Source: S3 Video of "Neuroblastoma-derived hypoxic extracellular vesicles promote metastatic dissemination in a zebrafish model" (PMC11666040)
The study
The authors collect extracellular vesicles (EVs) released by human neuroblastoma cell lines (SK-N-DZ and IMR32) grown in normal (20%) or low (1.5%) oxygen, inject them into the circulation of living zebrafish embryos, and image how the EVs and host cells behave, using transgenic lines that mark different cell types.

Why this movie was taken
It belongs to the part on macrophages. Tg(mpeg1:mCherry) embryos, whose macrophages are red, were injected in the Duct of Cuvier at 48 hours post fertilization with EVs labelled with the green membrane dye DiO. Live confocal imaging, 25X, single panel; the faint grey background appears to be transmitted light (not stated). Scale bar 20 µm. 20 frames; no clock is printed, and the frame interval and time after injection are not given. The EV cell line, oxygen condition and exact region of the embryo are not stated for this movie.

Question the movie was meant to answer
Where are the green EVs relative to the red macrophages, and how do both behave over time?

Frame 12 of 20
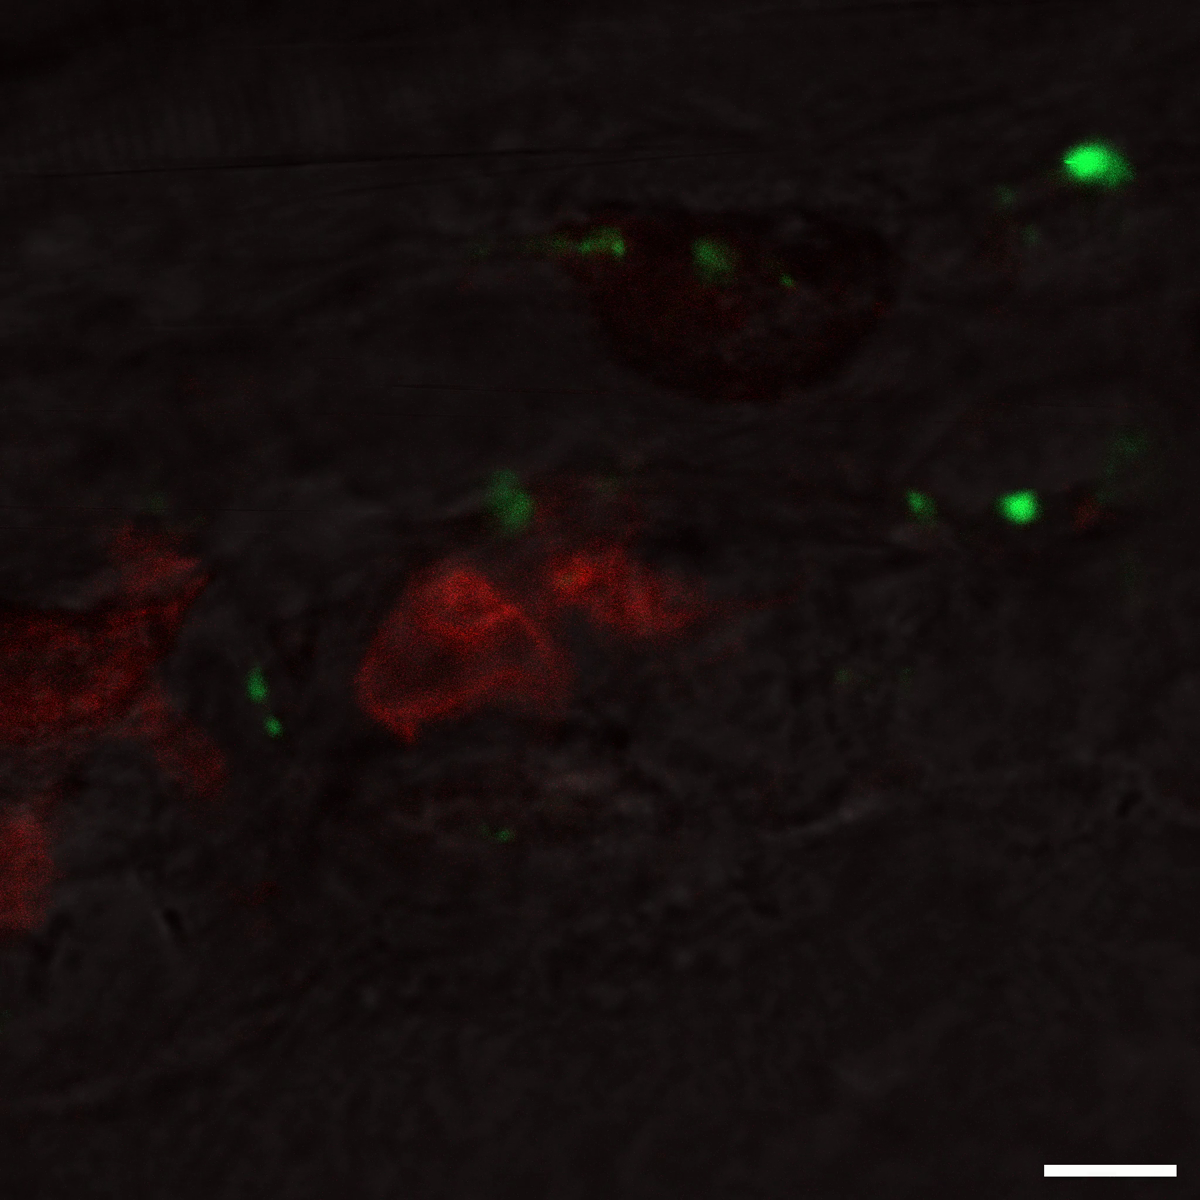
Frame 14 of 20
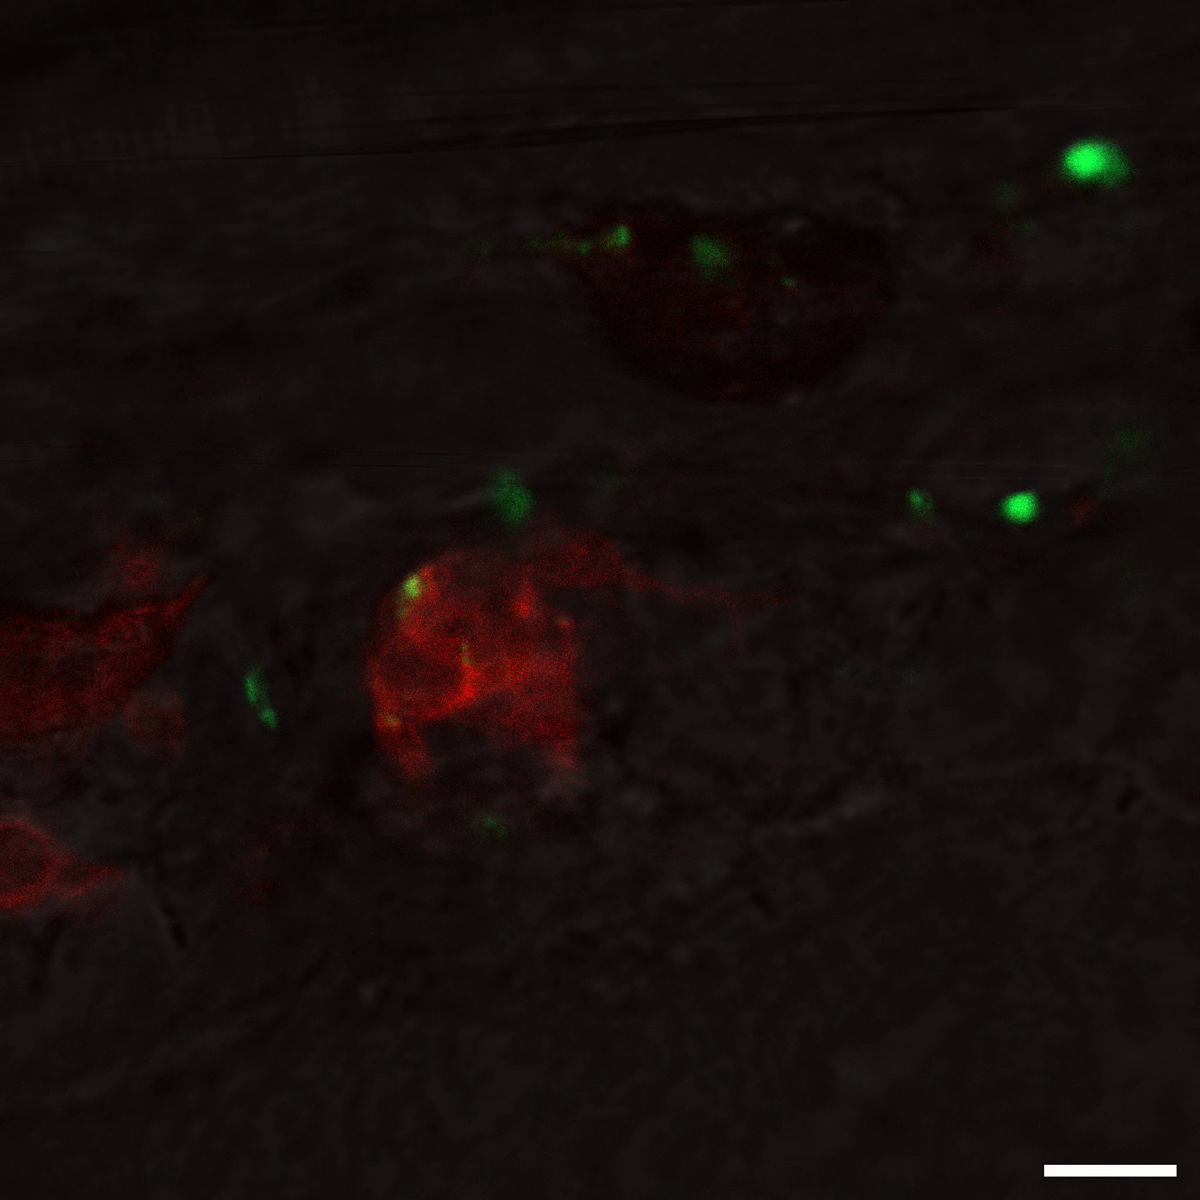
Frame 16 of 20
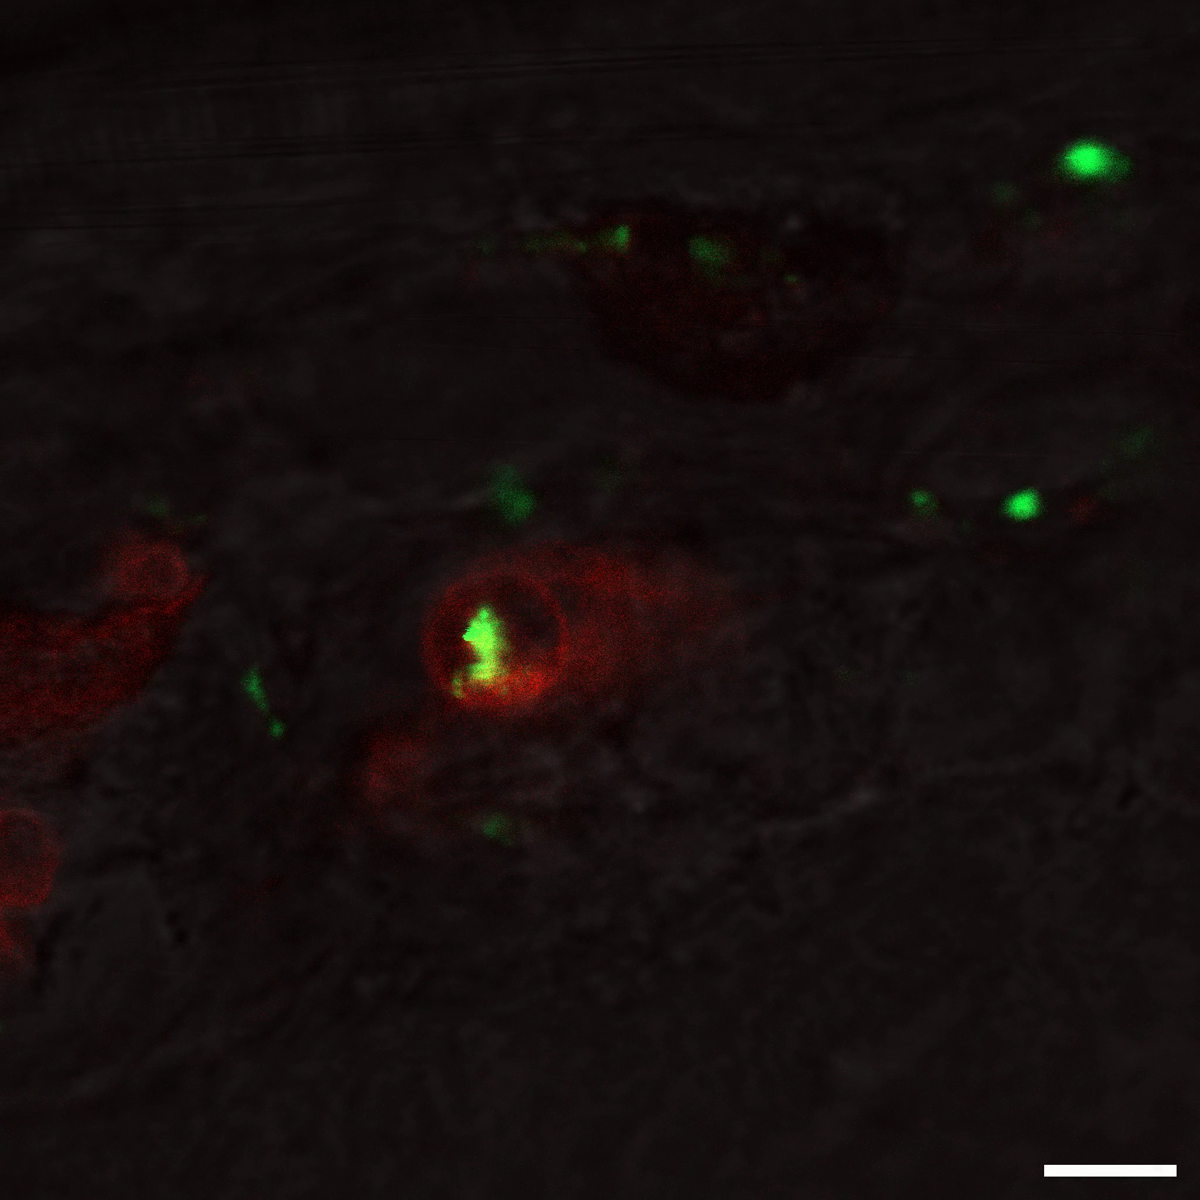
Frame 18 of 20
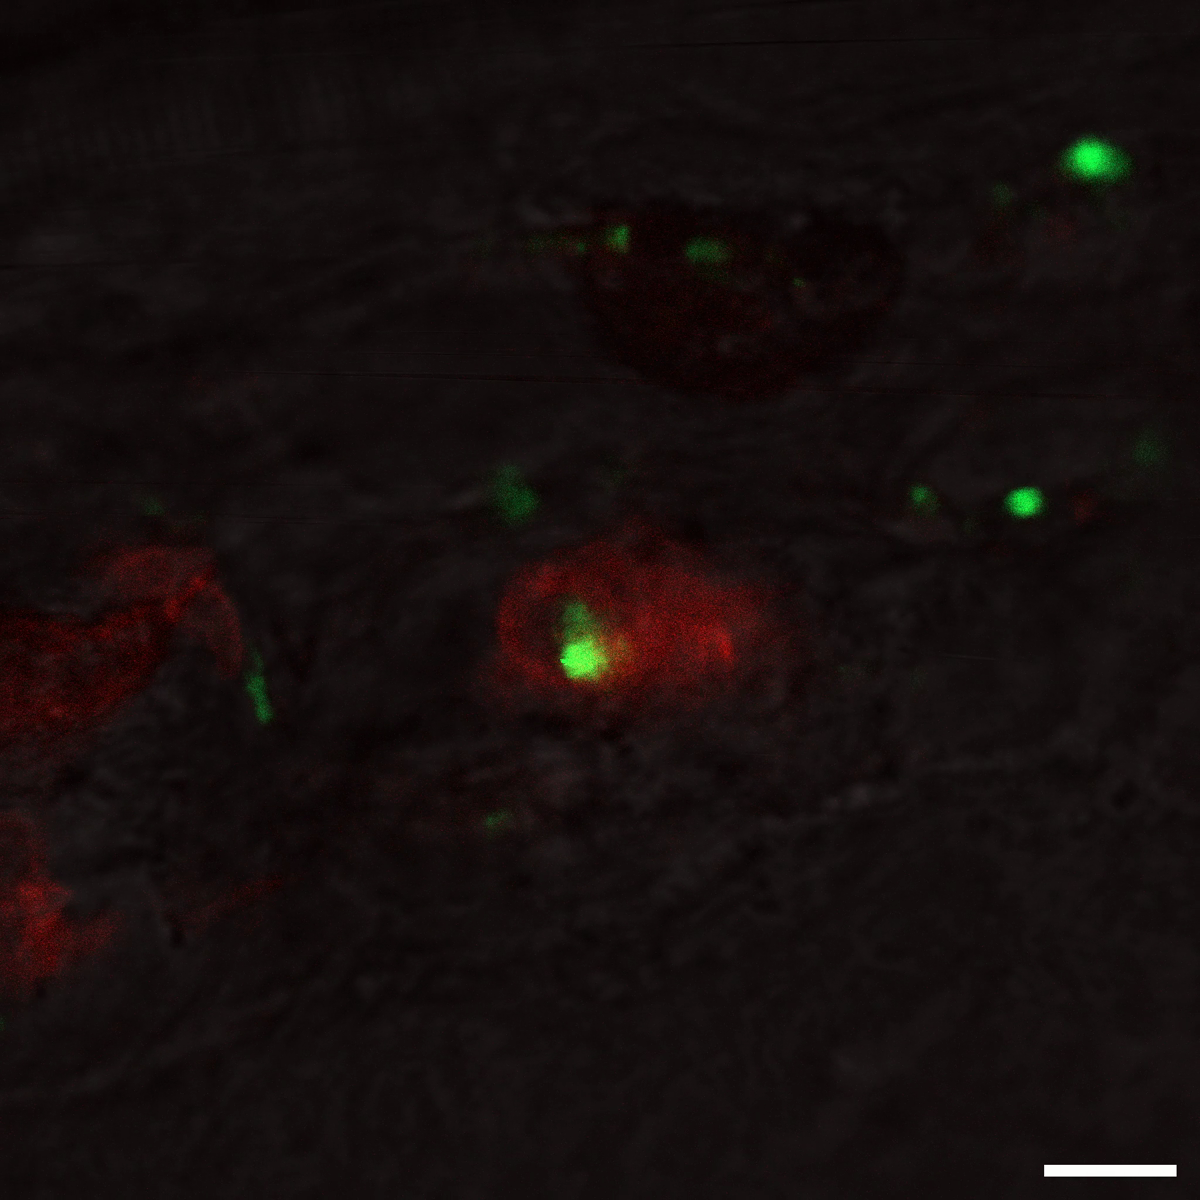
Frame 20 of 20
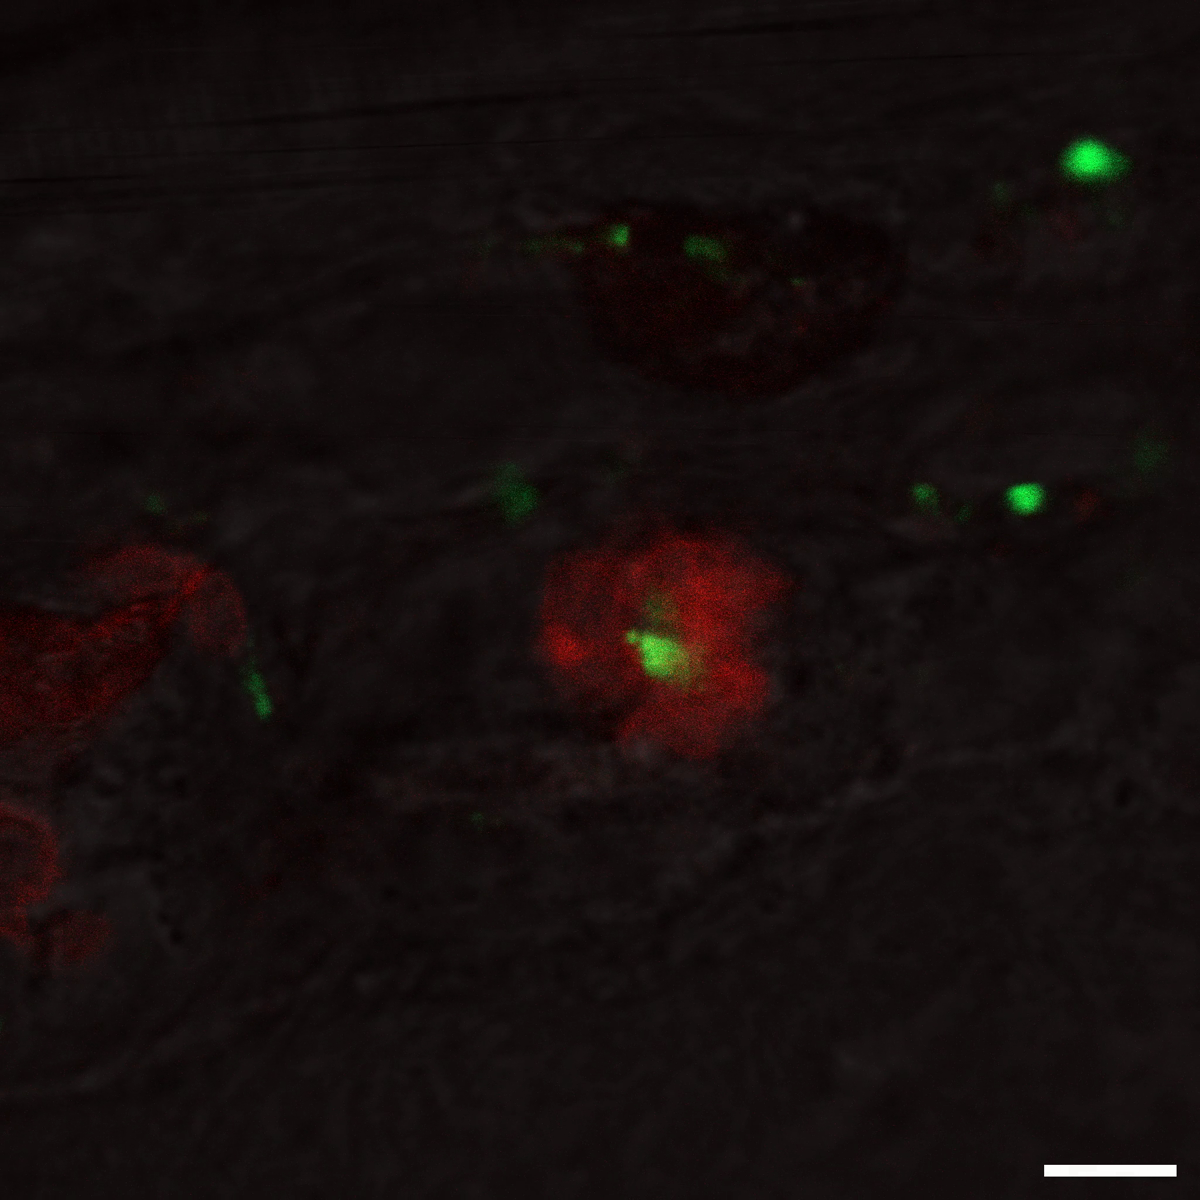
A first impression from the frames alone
The dense EV mass appears where an empty, rimmed space stood one frame earlier. In frame 15 a rounded mCherry-poor space with a thin rim and no obvious DiO lies beside several small DiO bodies. In frame 16 a rimmed space lies in nearly the same place, with its far rim almost unmoved by eye. The front cytoplasm that held the small DiO bodies is gone, and a mass about 14 µm long lies partly in the space. A giant vacuole may have received cargo by fusion with EV-bearing compartments, or the cell front may have folded back over the vacuole and brought the cargo into plane. An engulfed EV-bearing cell is less likely because the space was empty just before and later narrows. The earlier notes did not link the two spaces as possibly one persistent compartment. Its identity is inferred.

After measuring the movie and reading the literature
Green cargo swings back into focus in macrophage
In one zebrafish macrophage, a green clump that seems to pop up inside an empty bubble is most likely material the cell had already taken up coming back into the single plane of focus; whether it lies inside the bubble, on its wall or across it cannot be told.

The deciding test, a z-stack with a membrane marker and a fluid-phase dye, cannot be made from this single-plane movie. What follows concerns one event in one macrophage; the paper's other two movies do not label macrophages.

The appearance is real. In frame 15 a rounded mCherry-poor space carries no DiO (green 12.0; outside 10.9-12.2). In frame 16 a ring about 20 µm wide surrounds a 59 µm2 DiO mass. That both outlines are one compartment is not shown. The lower-right rim moves 0.3 µm or less, but the upper right moves up to 2 µm, the ridge match is 0.23 within a range of 0.18-0.54, and the red outline changes more than at any of the other 18 steps.

Cargo moving through the focal plane is the best explanation of the sudden appearance, about 75%, inferred. The cell held up to 345k units of DiO in frames 1-8, about 2k in frames 10-12 and 350k in frame 16. The bodies visible in frame 15 hold 78k, so they cannot alone make the mass. Static spots are steady, so the cell moved. Three observations do not help this reading: the mass leaves no haze in frame 15, it arrives sharp in one step of +271k where the largest loss was 140k, and it returns as one body where several had been. Gathering out of view is possible.

Where the mass lies is undecided. It is rich in red (119; dark space 29-45) and this is not bleed-through from DiO, since extracellular DiO reads 19-21. I first took this as evidence against a luminal position, but the check weakens it: 19 of 32 observations of DiO bodies in frames 1-9 are also red-raised, and in the upper mass red and green are equally wide. Only the lower mass has a much wider red band (11.0 against 3.8 µm), as cytoplasm or a vacuole wall would give. Fusion into a giant vacuole stays at about 12%, a new meal at 7%, a second cell at 5%.

The paper reports uptake only; Fig 5C is by eye about frame 7, and Fig 3 and S3 Fig do not show macrophages. Macropinosome-phagosome fusion, large shrinking macropinosomes and a collecting compartment in microglia are already described, and single-plane views of zebrafish phagosomes are known to be hard to resolve. Nothing new is established.

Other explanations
1. Fusion of EV compartments with one persistent giant vacuole, cargo in its lumen: about 12%. For: mass within the ring outline; hollow DiO-free one frame before; lower-right rim steady; upper red matches green in width, as a body projecting into a lumen could; mass compact thereafter (5 of 5 frames). Against: visible bodies hold too little DiO; rim persistence is ordinary (0.23); lower red much wider than green. Fusion of out-of-plane cargo is not excluded.
2. Cargo gathered at the wall of a true vacuole that is a bystander: a sub-case of the best explanation, not separable from a cytoplasmic fold here.
3. Newly engulfed EV-laden cell or debris: about 7%. For: round hollow and bright mass together. Against: hollow DiO-free in frame 15; the cell carried similar DiO in frames 1-8.
4. A second EV-loaded macrophage entering the plane: about 5%. For: broad out-of-focus red body to the right in frames 16-20, largest outline change, loss of the front cytoplasm. Against: outlines overlap and one body is followed by eye. Identity through frames 9-16 is not proven.
5. Channel or display artefact: about 1%. Extracellular DiO gives no red; frame differences are uniform at 1.98-2.30.

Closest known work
Nearest for this cell: PMC11666040 (source, passages opened) reports the uptake only.
Nearest for the proposed mechanism: PMC13143211 (passages opened), macropinosomes docking and fusing with phagosomes, proven with dextran in Dictyostelium; differs in organism and cargo.
PMC9630563 (review, passages opened): macrophage macropinosomes of 0.2-10 µm that shrink and fuse with lysosomes; the ring here is about 20 µm wide and of unknown identity.
PMC13250125 (passages opened): microglial phagosomes fuse with a single large compartment, the gastrosome, citing earlier zebrafish work; differs in cell and cargo.
PMC4553390 (passages opened): zebrafish microglial phagosome-like structures about 10 µm across, not readily resolved by standard confocal without 3D rendering; the closest caution.
PMC9203271 (abstract only): macropinosome shrinkage by ion transport.
What is left as new: nothing established; only an untested possibility in one cell.

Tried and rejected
Rejected: stage or focus jump (static spots steady); DiO bleed into red. Whole-frame registration returned 0 and was not used. Weak: circle fit of the frame 15 space (one clean arc); transmitted light shows no clear vacuole border. Withdrawn: that red in the mass proves it is not luminal. The body count (19 of 32 red-raised) and the equal widths in the upper mass went against it. Haze search: no out-of-focus glow at the future mass position in frame 15, which does not help the re-entry reading. Later narrowing of the hollow is not interpretable in one plane.

